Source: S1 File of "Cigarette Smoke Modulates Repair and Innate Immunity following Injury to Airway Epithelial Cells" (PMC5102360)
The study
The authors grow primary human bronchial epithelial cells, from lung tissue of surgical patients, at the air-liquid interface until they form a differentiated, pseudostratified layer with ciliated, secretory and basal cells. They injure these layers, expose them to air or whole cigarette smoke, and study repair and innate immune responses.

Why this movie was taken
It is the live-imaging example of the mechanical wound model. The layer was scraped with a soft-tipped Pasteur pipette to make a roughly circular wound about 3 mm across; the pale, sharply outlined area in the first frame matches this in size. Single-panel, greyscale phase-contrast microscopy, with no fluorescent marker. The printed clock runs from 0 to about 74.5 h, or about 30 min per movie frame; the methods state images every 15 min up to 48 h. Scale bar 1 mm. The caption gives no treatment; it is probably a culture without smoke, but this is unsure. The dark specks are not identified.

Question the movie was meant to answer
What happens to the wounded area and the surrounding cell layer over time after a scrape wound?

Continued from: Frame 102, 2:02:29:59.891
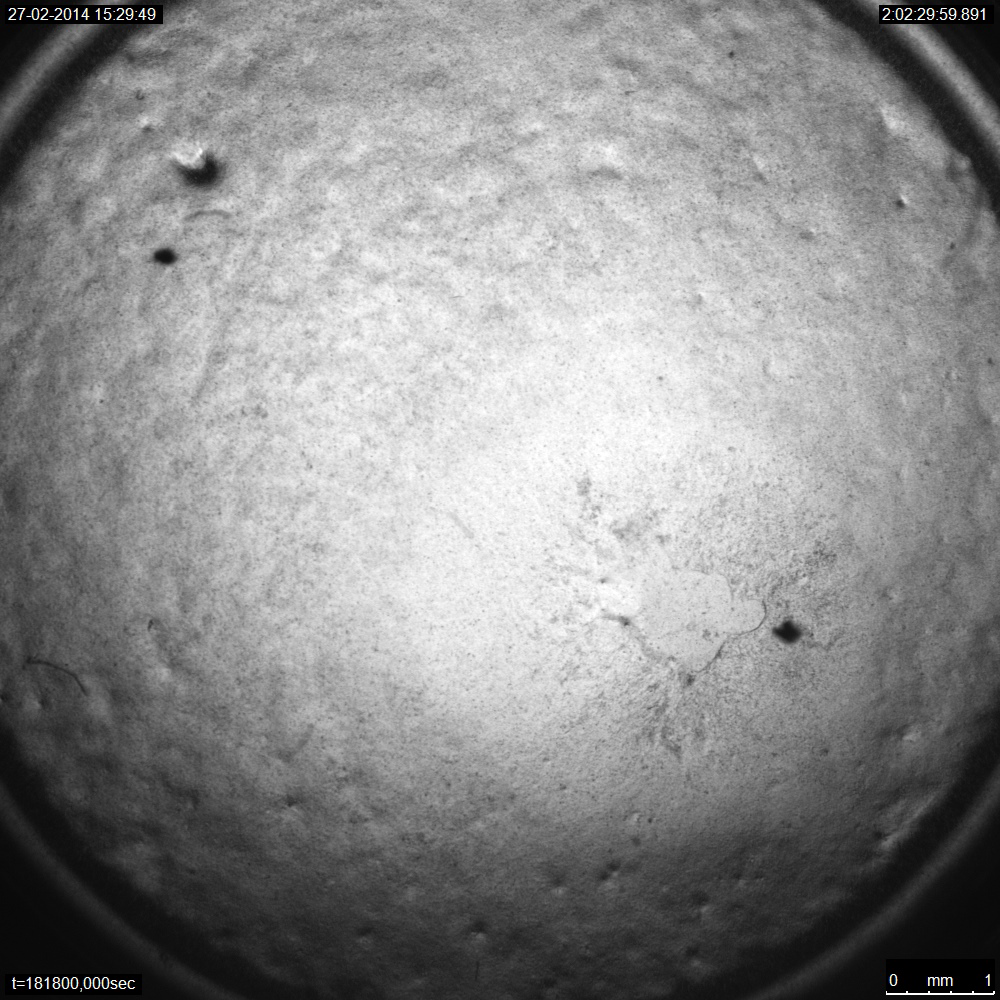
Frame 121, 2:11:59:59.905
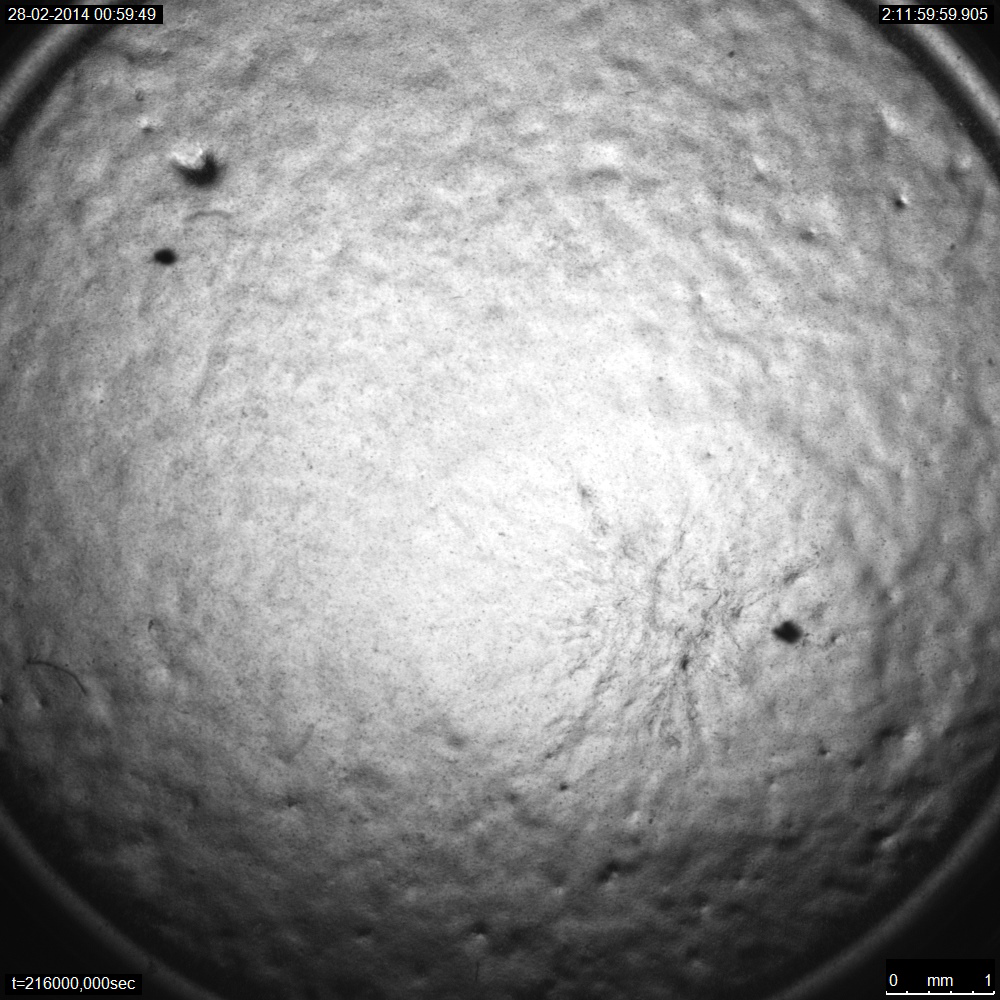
The epithelium has almost covered the wound by 60 h. The last gap, about 1.5 by 0.9 mm at 50.5 h, shrinks from all sides, and its narrow right lobe pinches shut before the rest. At 60 h the fronts still outline a smooth patch roughly half a millimetre across. The membrane's fixed texture is fading from it, so very thin cells may already cover part, but its edges have not met. They close at roughly 35-50 µm/h, similar to the upper and lower fronts before, with no final burst. Fronts meeting along seams, with tension in a shortening rim, may sustain this pace; a purse-string fits but is not shown.

The pocket at the left tip forms again as a separate, thick-rimmed opening. It rounds into a ring, shrinks to about 0.1 mm by 58.5 h and is gone at 59 h. A small hole sealing itself, or a trapped bubble of fluid or air being lost, would look alike.

Streaks sharpen and lengthen into a radial scar as the gap closes, suggesting that cells are stretched or puckered toward it. The fixed dark spot is not drawn in. The ripples in the surrounding layer strengthen and spread until about 58 h; they could be folds in the tissue or surface mucus and fluid.

Coverage would not prove restored tight junctions, barrier function or ciliated and secretory cells.

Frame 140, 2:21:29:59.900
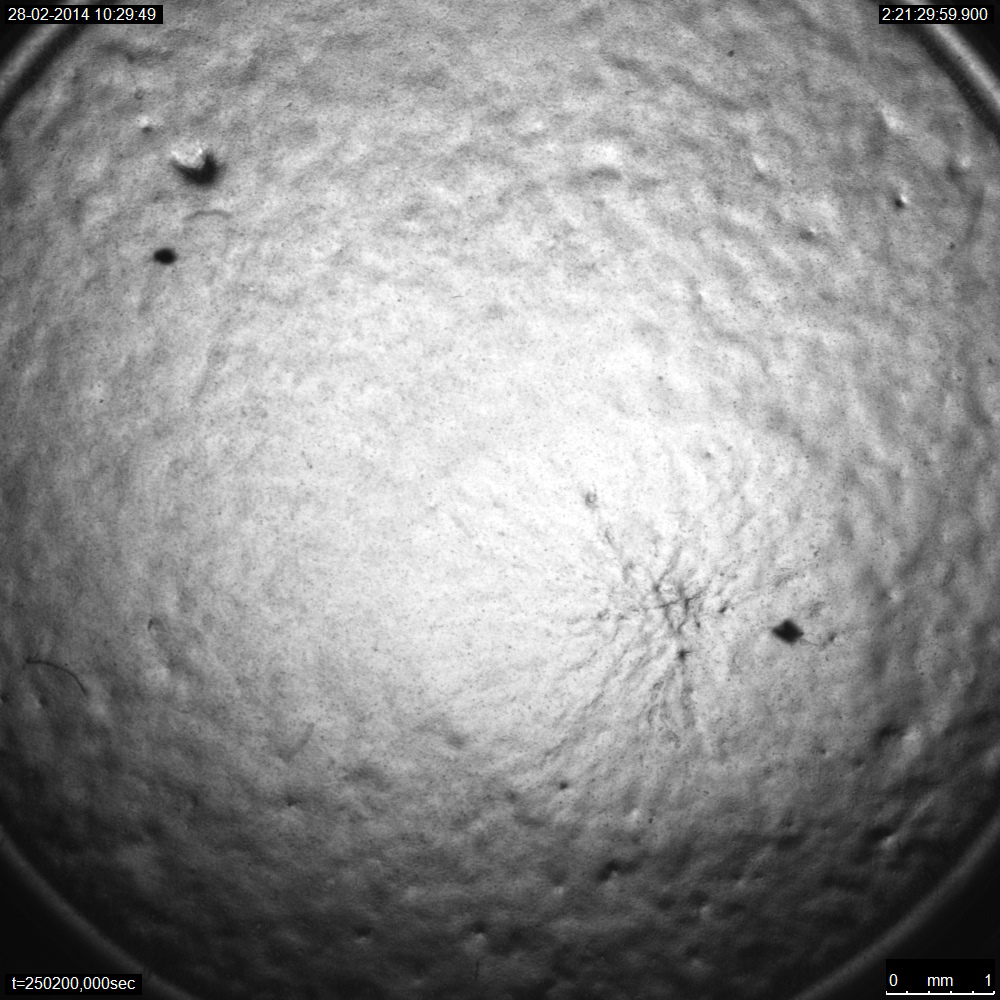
The epithelium completes closure and then shifts from covering ground to reworking the junction where its fronts met. The outline of the last patch narrows to a line by about 63-65 h. No gap reopens afterwards, so the cells have probably attached to each other or to the membrane firmly enough to withstand the remaining tension.

The diffuse radial scar condenses, mostly by about 65-67 h, into a compact knot of short, crossing ridges. Tissue within about 0.5 mm of it moves inward by roughly 0.05-0.15 mm, farthest on the left flank and mostly before 65.5 h, while the fixed dark spot and ripples beyond about 2 mm stay put. At first this is the fronts still converging; afterwards the slower residual creep suggests local contraction or crowding of converged cells, not movement of the whole layer. Several outer streaks, especially toward the dark spot, soften as stretched cells probably relax or rearrange. Shed cells or mucus trapped in the seam could also darken the ridges.

The ripples' stability favours settled tissue relief over flowing mucus, though immobile mucus remains possible. Proliferation and redifferentiation cannot be judged here.

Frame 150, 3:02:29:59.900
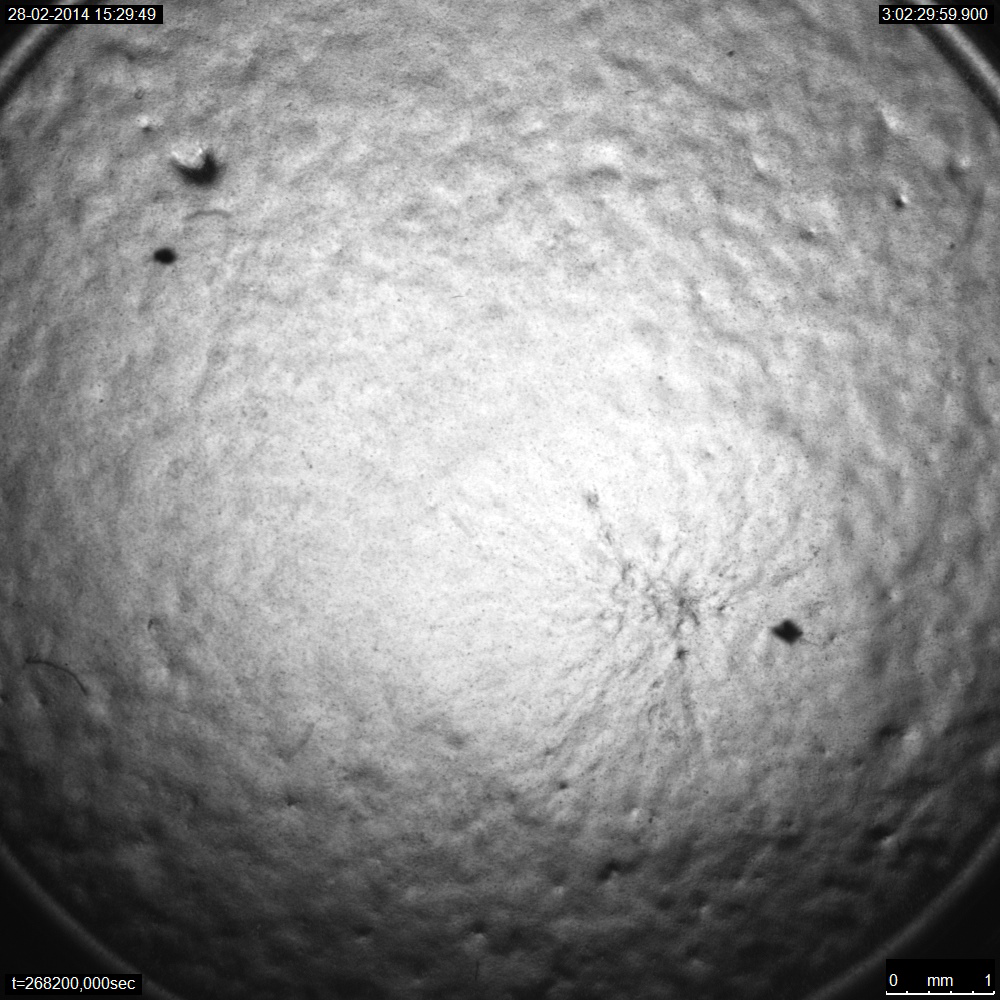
The closed epithelium is now settling: the knot where its fronts met loosens over these 5 h, and no gap reopens. The sharp, crossing ridges at its centre gradually soften into a patchier, granular cluster, and the fine streaks beside the fixed dark spot fade further, while the longer streaks on the lower side persist. Landmarks above and below the knot no longer creep inward measurably, so the local contraction or crowding suggested earlier has probably ended. Crowded cells may be easing apart, rearranging or being extruded as tension falls; dispersal of trapped mucus or shed cells would look similar. The surrounding ripples hold their positions, so the change is confined to the scar.

Overall, this layer covered a roughly 3.5 mm wound by about 63-65 h as a connected, unevenly advancing sheet, then remodelled its seam. The movie shows coverage, but not the contribution of division, barrier recovery or the return of ciliated and secretory cells.

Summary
A differentiated bronchial epithelium restores its cover by moving as a joined sheet: edge cells probably crawl and spread over the bare membrane while junctions link them to the rows behind. Scraping left a gap about 3.5 by 3.1 mm at 0 h. After a lag of only about 1-3 h, the rim advanced, with a pale band of probably flattened cells behind it. About 13% of the area was covered at 8 h and 30% at 17.5 h, close to a published scratch assay in differentiated bronchial cells (PMC6145058: about 15% at 8 h, 35% at 16 h). Most fronts moved at roughly 15-30 µm/h until about 41 h, while one short notch on the right side stalled and was rounded by its neighbours. Tissue followed the front over a zone about 1 mm deep; beyond that it barely moved. The upper and lower fronts sped up to about 40 µm/h by 50.5 h. A patch about half a millimetre wide was still outlined at 60 h, and the margins met by about 63-65 h. The radial scar condensed into a compact knot by about 65-67 h and loosened slightly by 74.5 h, without reopening. Spreading and edge tension are inferred from shape and motion; the molecular drivers and the share of cell division were not visible.

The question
The movie answers the question clearly for coverage and partly for repair. The wounded area is re-covered by the surrounding epithelium, which stays continuous and closes inward from its whole rim, though unevenly. The open gap is largest at 0 h, smaller at 17.5 h and 34.5 h, nearly gone at 60 h and closed by about 63-65 h; the 74.5 h frame shows it still closed. The surrounding layer also changes: a dark belt appears and fades, streaks form toward the wound, and ripples remain afterward. The movie cannot show whether barrier function, ciliated and secretory cells or normal thickness returned. It is one culture, its treatment is uncertain, and it has no comparison.

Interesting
1. A short stretch on the right side stalled while the sheet on both sides kept moving. It lay about 0.3 mm in front of a patch that was dark at 0 h and became a cluster of bright, rounded bodies. Local scrape damage or dying cells could explain it, as could altered matrix. The stall is clear; the cause is a guess. Live-dead dyes, matrix staining and repeated wounds could test it.

2. A broad dark belt formed around the wound, darkest at roughly 8-18 h, then thinned while its outer patches stayed in place. It could mark changed cell height or packing, or surface fluid, perhaps medium leaking through the breach. The change is clear, though lighting may contribute; its meaning is uncertain. Confocal height imaging, dye added to the basal medium and an apical wash would separate these.

3. Ripples in the surrounding layer rose from about 42-45 h, as the belt faded and the gap became small, levelled off by about 58-60 h and persisted, while the radial scar condensed around and after closure. Residual tension and crowding could explain both, as could trapped mucus, shed cells or a change in surface fluid. I am fairly sure of the local inward movement, less of its cause. Laser cuts, myosin inhibition after closure, and actin, mucin and cell-death staining could test this.

